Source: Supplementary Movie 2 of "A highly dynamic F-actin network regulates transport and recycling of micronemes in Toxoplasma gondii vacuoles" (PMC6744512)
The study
Toxoplasma gondii tachyzoites grow inside a vacuole in human fibroblasts, and each mother cell builds two daughters within itself. The authors tag the microneme protein MIC2 with HaloTag and ask what happens to the mother's micronemes (secretory organelles) during replication.

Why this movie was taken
To follow individual MIC2 vesicles in live parasites by structured illumination microscopy (SIM). Green is MIC2; magenta is microtubules stained with SiR-tubulin. No drug treatment is mentioned. Left: one parasite, with white and blue arrows and drawn tracks (one green, one blue) for vesicles the authors followed. Middle: a vacuole described as 8-stage, with dashed outlines and blue, white and magenta arrows for three vesicles in the residual body, the region where the parasites' posterior ends meet. Far right: apparently an enlargement of the arrowed area. Tracks, outlines and arrows are overlays. The recordings have separate clocks, apparently min:s, reading 0 to about 2:50 (left) and 0 to about 2:14 (middle). Scale bar 5 µm.

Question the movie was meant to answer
Do MIC2 vesicles move within and between parasites in a vacuole, and if so, where and in which directions?

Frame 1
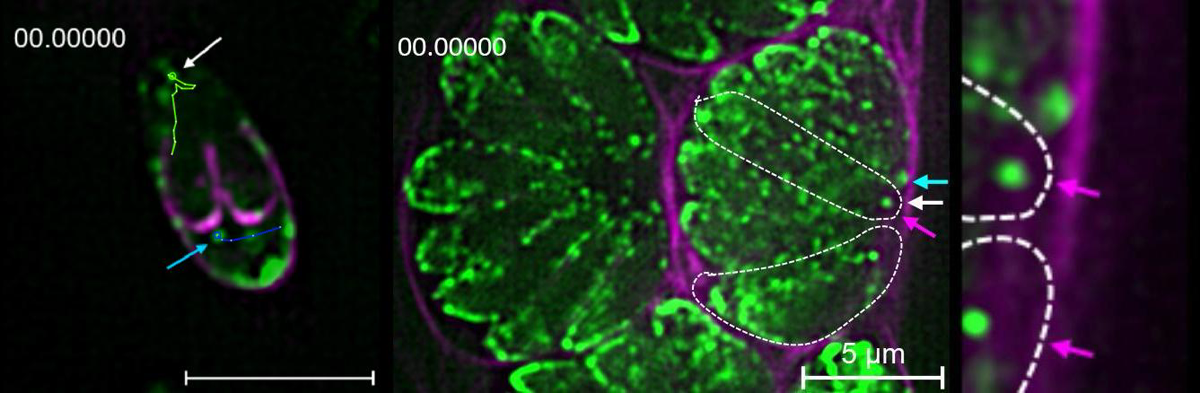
Toxoplasma tachyzoites divide by endodyogeny: two daughters assemble on microtubule scaffolds inside a living mother, which is then largely consumed. MIC2 is an adhesin stored in micronemes, which cluster near the apical end and release it for gliding and invasion. Sister parasites stay joined at their posterior ends through the residual body, so micronemes could be made anew, passed from mother to daughters, or exchanged between sisters. Following single MIC2 vesicles tests whether such movement occurs.

The single parasite is mid-division, with SiR-tubulin outlining two daughter cups side by side. Their dense closed ends, probably the daughter apices, face the end of the mother richest in MIC2, so that is probably her apex. MIC2 remains mostly outside the cups, along the mother's periphery, suggesting that she still holds most of her micronemes. One followed vesicle lies at her opposite, probably posterior, end and the other just beyond the daughter tips; their drawn tracks preview movement not yet seen.

In the large vacuoles, edged by probable host microtubules, most parasites carry MIC2 as apical caps plus scattered vesicles, and no daughter scaffolds are evident. In the outlined parasite, one vesicle sits inside the posterior tip and another just outside it, apparently in the residual body. A still frame cannot show whether either will cross.

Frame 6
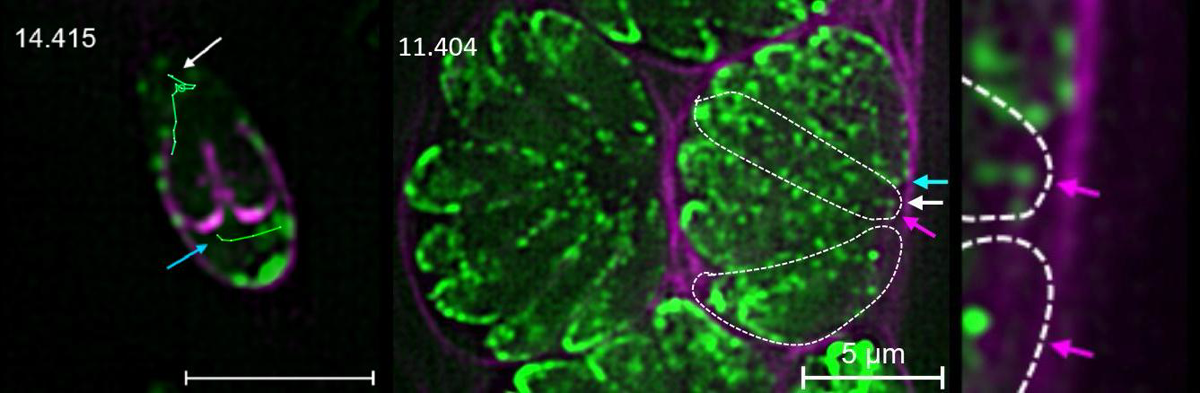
MIC2 vesicles move within seconds, far faster than the daughters grow: the SiR-tubulin cups do not visibly change. In the dividing mother, the vesicle just beyond the daughter tips travels sideways to her edge, following its drawn path of about 1.7 µm by 12 s, with final steps of about 0.25 µm/s. No labelled microtubule lies along that route, so transport on actin by a myosin is a reasonable guess, given that such motors move vesicles elsewhere in this parasite (PMC7880465). The vesicle at her opposite end shuttles about 0.7 µm across her posterior and partly back, so it is mobile but still confined.

In the large vacuole, the vesicle inside the posterior tip stretches, bends and by 11 s resolves into three dimmer spots. Their summed signal roughly matches the original, so it was probably a cluster, or has divided, rather than sinking out of focus. The smallest spot lies at the border facing the lower sister. The vesicle outside moves about 0.35 µm to the upper parasite's border and dims without visibly entering. A vesicle in the lower parasite stays round and nearly still, arguing against drift. No vesicle has yet crossed between parasites.

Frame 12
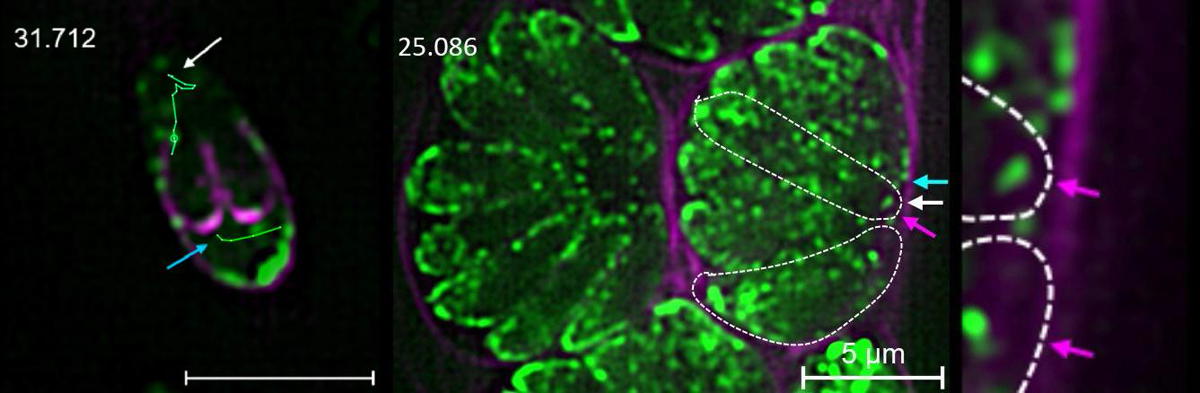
MIC2 vesicles switch between confinement and directed runs. In the dividing mother, the vesicle that had shuttled at her probable posterior end now runs forward about 1.4 µm (if the left bar is also 5 µm), including one 0.7 µm step in under 3 s, and reaches the level of one daughter cup's open rim. It was therefore only transiently confined. The direction is what handing maternal micronemes to a daughter would require, but the vesicle is faint and entry is not yet shown. Stop-and-go movement would fit intermittent engagement with actin, though nothing here labels actin.

In the large vacuole, two of the dim spots inside the upper tip join into one elongated vesicle by about 18 s, while the third stays apart. It waits on the border facing the lower sister until about 21 s, then slips into the gap between the two parasites by 25 s. It carries about a third of the combined MIC2 signal, so part of the original vesicle or cluster has probably separated for export. Beside the tip, MIC2 brightens at the end of a chain along the vacuole's edge, pauses, then dims.

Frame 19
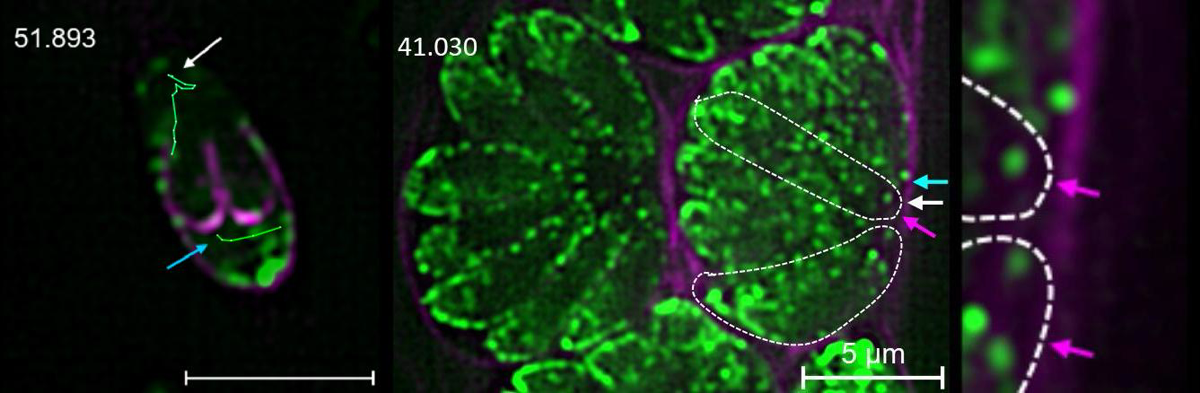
A MIC2 vesicle passes from the upper parasite into her lower sister, the first exchange that can be followed step by step. The spot that left the upper tip lies in the gap at 27–30 s, reaches the lower parasite's border by 32 s, is just inside by 34 s and about 0.25 µm inside by 36 s, where it remains. The crossing covers about 0.5 µm in 11 s, slow for a motor run, so it may be pulled in brief steps or squeezed through a narrow cytoplasmic connection, probably along actin. It brightens in the gap, so focus changes too, but its positions are continuous. The vesicle left in the upper tip rounds up and stays put.

In the dividing mother, the followed vesicle pauses at the daughter's rim until about 37 s, then advances to about 0.4 µm past it by 40 s, where its marker ends. MIC2 there roughly doubles on arrival and stays raised. This places it within the daughter's outline beside her side wall, consistent with the authors' description of recycling into a daughter; a position just above or below the cup cannot be excluded.

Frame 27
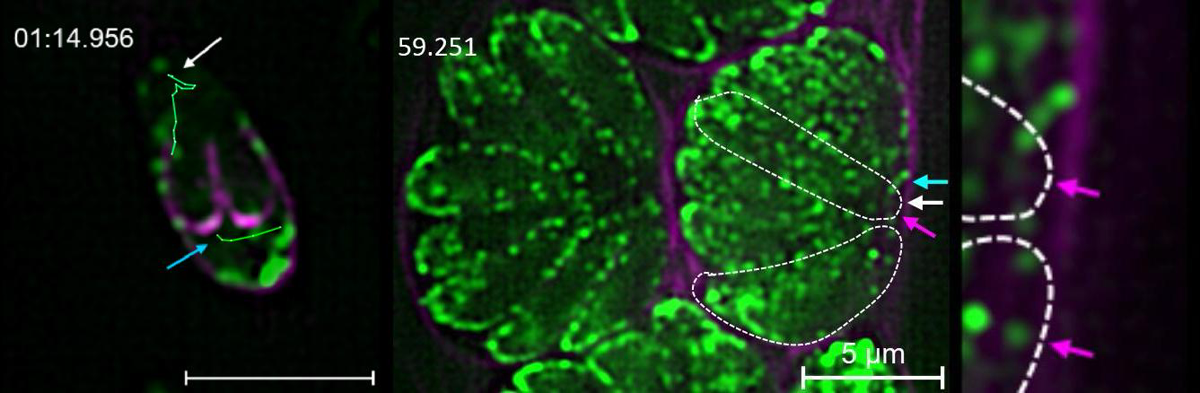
The MIC2 vesicle resting in the upper parasite's posterior tip starts moving again, out toward the residual body. It holds still until about 43 s, then shifts roughly half a micrometre to the parasite's border by about 52 s as its signal spreads into fainter spots. From 52 s, MIC2 forms a short chain across that border to the brighter vesicle outside, which barely moves. The chain persists to 59 s, so it is more than flicker. It probably marks vesicles queued in, or held at, a narrow cytoplasmic connection; membrane continuity or fusion cannot be resolved, and a faint spot already at the border could be part of it.

The vesicle that entered the lower parasite dims but stays visible and inside her border throughout. A separate faint MIC2 spot appears in the gap at about 50 s and sits at the upper parasite's other border, facing that sister, from 52 to 59 s. Its origin is not seen: it may be a fragment of the dimming vesicle, or another vesicle coming into focus.

In the dividing mother, the daughter cups do not visibly grow, MIC2 stays raised beside the daughter's rim, and no new transfer is evident.

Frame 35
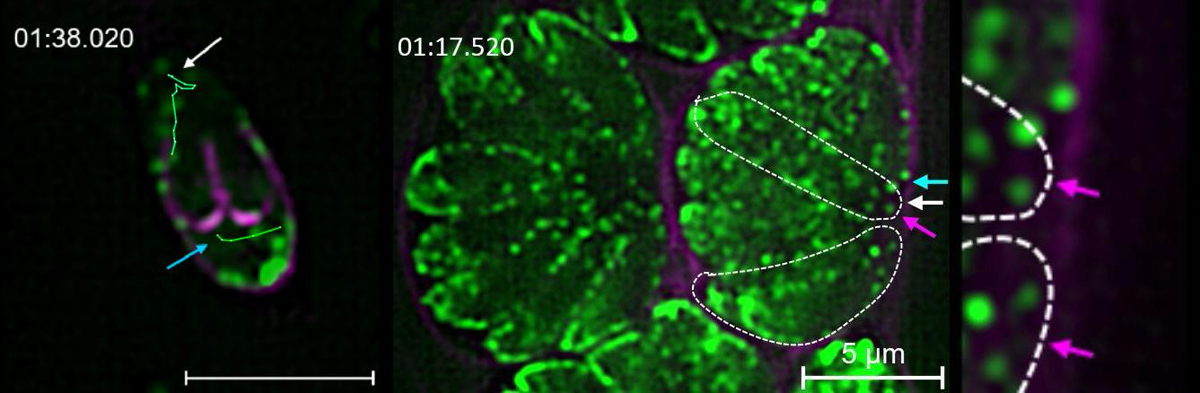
MIC2 vesicles now cross the border in the opposite sense: one passes from the gap into the upper parasite. The faint spot on her border at 59 s sits just inside by about 1:01, is about 0.3 µm deep in the tip by 1:06, and stays there to 1:17. The vesicle that entered the lower sister remains inside her meanwhile and moves a little deeper, so the two are distinct and this is not that whole vesicle returning; where the new arrival came from was not seen. A short run on actin followed by capture in the tip is a plausible mechanism.

The chain across the upper border separates by about 1:15 into two round vesicles, one at the border and one still outside. It was therefore probably closely spaced vesicles, not a lasting membrane bridge, and the outward move from the tip has not been completed.

In the dividing mother, the daughter cups and main MIC2 store remain essentially unchanged.

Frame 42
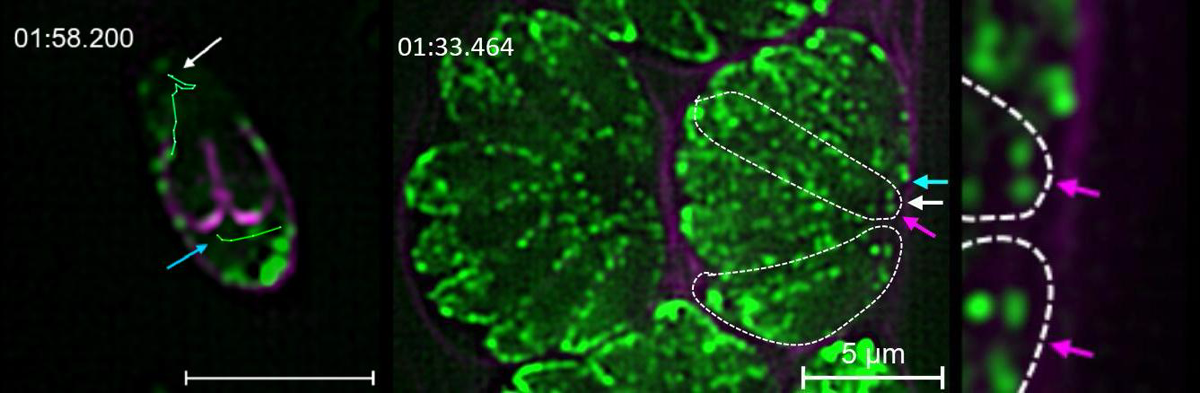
A MIC2 vesicle held at the upper parasite's posterior border now moves into its tip. It shifts inside the border by about 1:22, pauses, then takes a second short step by about 1:29, settling next to the vesicle that entered earlier. The total move is only about 0.3 µm, but both that vesicle and the one outside hold their positions, so drift is unlikely. Slow, stepwise movement with pauses suggests brief pulls by a motor, probably myosin on actin, near a narrow connection. The border vesicle may be the one that headed outward from this tip; if so, it has reversed, and its net transfer is nil.

The outside vesicle stays put, and a second MIC2 spot appears beside it only at the end, too briefly to call an arrival. In the lower parasite, a fainter vesicle settles beside the bright one from about 1:26. It is probably the one that entered at 34–36 s, which has worked about 0.6 µm deeper and so has been retained rather than returned.

In the dividing mother, MIC2 rearranges slightly within the main apical store, but the daughter cups do not change and no transfer is visible.

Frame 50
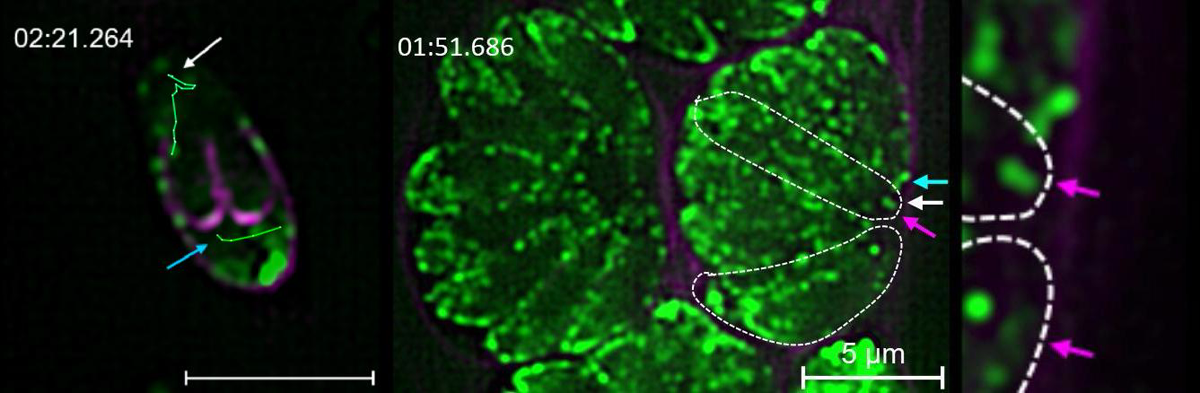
The two MIC2 vesicles in the upper parasite's tip now come together. The more recent arrival moves about a quarter of a micrometre deeper and toward its neighbour, touching it by about 1:40; by 1:45 they form a dumbbell, and by 1:52 a short rod. The neighbour barely shifts, so this is vesicle movement rather than drift. They have probably docked or been gathered at a shared site, perhaps on actin. Fusion cannot be claimed: they are near SIM's resolution limit, and a similar rod in this tip earlier rounded up.

In the residual body, the bright vesicle keeps its place, but MIC2 extends from it toward the upper border from about 1:47 and reaches it by 1:49. This is roughly where the earlier chain formed, suggesting a reused route, though entry is not shown. The second spot beside this vesicle was transient.

In the lower parasite, the fainter vesicle fades while the bright one stays. The dividing mother shows no new transfer.

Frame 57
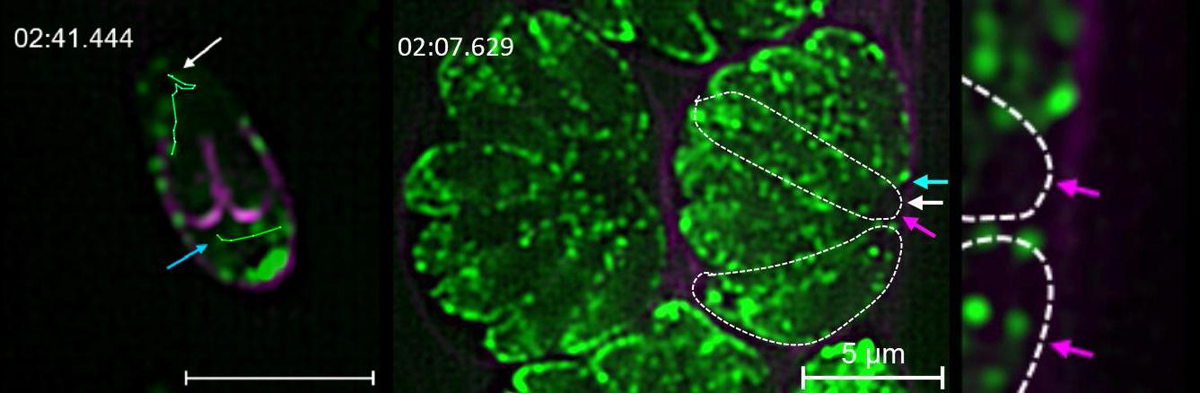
MIC2 leaves the upper parasite's posterior tip and crosses toward the lower sister, a second export along nearly the same route as the first. The rod in the tip separates into two vesicles by 1:56, so they had probably docked or sat close together rather than fused. Both shift toward the border by 2:01. By 2:03 a single brighter spot is at that border, by 2:05 in the gap, and by 2:08 on the lower parasite's edge, a journey of under 1 µm. The tip is now empty, and the moving spot carries about four-fifths of the pair's combined MIC2 signal, more than either vesicle alone, so both probably travelled together. The ordered steps fit a brief directed run, probably on actin through the residual body, though full entry is not yet shown.

A fainter MIC2 spot farther along the gap was present by 1:56, before the tip emptied, and moves onto the lower parasite's border; it is therefore not this cargo. The vesicle already inside the lower parasite brightens again by 2:03. The bright residual-body vesicle stays put, while MIC2 beside it slides about 0.4 µm along the upper border without clear entry. The dividing mother shows no new transfer.

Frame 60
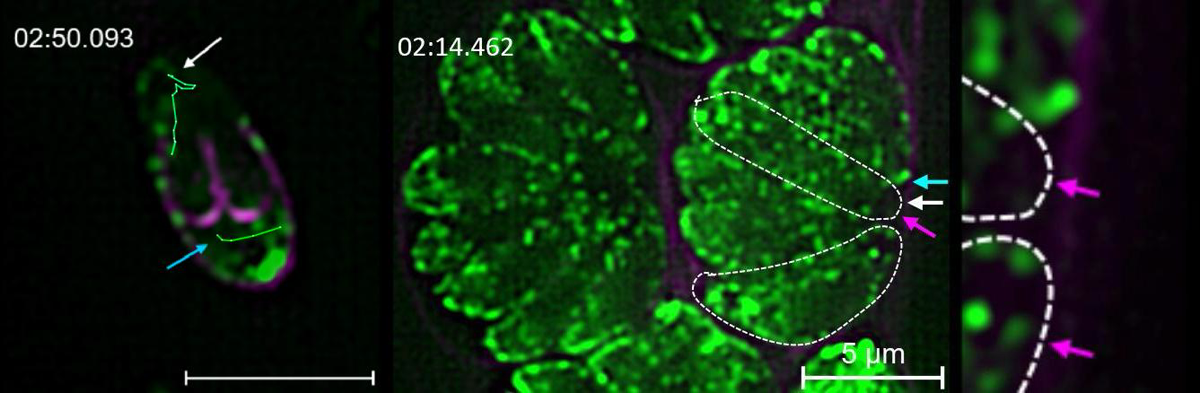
The lower sister now appears to take in the MIC2 that left the upper parasite, completing a second upper-to-lower exchange. The spot sits on her posterior border at 2:08, is just inside by about 2:12 and stays there at 2:14. This last step is only about 0.2 µm, and the border is a drawn outline, but the neighbouring vesicle deeper in her tip holds still, so drift is unlikely. A second, fainter MIC2 spot farther along the gap hovers at her border and lies at or just inside it at the end. It was in the gap before the upper tip emptied, so it is separate cargo of unknown origin.

The bright residual-body vesicle repeatedly extends toward the upper parasite without entering, perhaps tugged while anchored.

The dividing mother's cups and main MIC2 store are unchanged, and MIC2 is still raised beside one daughter's rim. Overall, MIC2 vesicles move both ways across parasite borders at the residual body, and one maternal vesicle reached a daughter, probably entering her. Actin transport is still inferred.

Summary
Tachyzoites assemble daughters inside a mother, and sister parasites stay joined through a residual body. MIC2 vesicles move on a scale of seconds in this system, alternating confinement with short runs, while the daughters show no visible growth.

In the dividing mother, one vesicle travelled about 1.7 µm sideways beyond the daughter tips by 12 s. Another shuttled at her probable posterior end, ran forward to the open rim of a daughter cup by 32 s, and stopped about 0.4 µm past it by 40 s, where MIC2 stayed raised for minutes. The cups and her main, probably apical, MIC2 store then changed little to 2:50.

In the large vacuole, part of a vesicle or cluster separated in the upper tip by 11 s, crossed the gap and lay inside the lower sister by 36 s, where it remained. Another vesicle passed from the gap into the upper sister at 0:59–1:06, and one stepped in from her border at 1:22–1:29. These two met by 1:45–1:52, separated by 1:56 and probably left together, lying inside the lower sister's outline by 2:12. Actin and myosin probably drive the runs, but neither is labelled.

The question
The movie answers largely yes. Movement within parasites is clear: the dividing mother shows sideways and posterior-to-anterior runs by 12 and 40 s. Movement between parasites is well supported but rests on few vesicles. It occurs at the posterior ends, through the residual body: from upper to lower sister twice (0:11–0:36 and 1:56–2:12) and from the gap into the upper sister once (0:59–1:06). The source of that last vesicle was not seen, so a complete lower-to-upper exchange is not shown. Borders are drawn, vesicles are alike and may change focus, so identity is not certain. Delivery from mother into a daughter is supported by one vesicle that ends within the daughter's outline, as the authors describe, but one optical section cannot exclude a position above or below the cup. In other work, an F-actin network joins sister parasites and is needed for material exchange (PMC5375643), which fits the inferred mechanism.

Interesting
First, the bright vesicle outside the upper tip repeatedly extends toward that parasite (0:52–0:59, 1:47–2:14) without entering. It may be anchored while pulled, or have smaller vesicles passing it. Confidence is moderate for the behaviour, low for the cause. Faster 3D imaging with an actin chromobody, before and after cytochalasin D, would test this.

Second, vesicles in the upper tip join and separate: one splits into spots before the first export, and two pair before the second. Summed MIC2 signal is roughly kept each time, suggesting clustering at a docking site rather than fusion, with moderate confidence, since they are near the resolution limit. Photoconverting one vesicle and checking for mixing, plus correlative electron microscopy, would distinguish these.

Third, one vesicle reaches a daughter while the mother keeps a large MIC2 store outside well-formed cups. Delivery may be gradual, with most maternal micronemes held back until late in division, but one parasite over a few minutes gives low confidence. Pulse-labelling maternal MIC2-Halo, chasing with a second dye and imaging through daughter emergence, with a membrane marker, would show when old MIC2 enters.

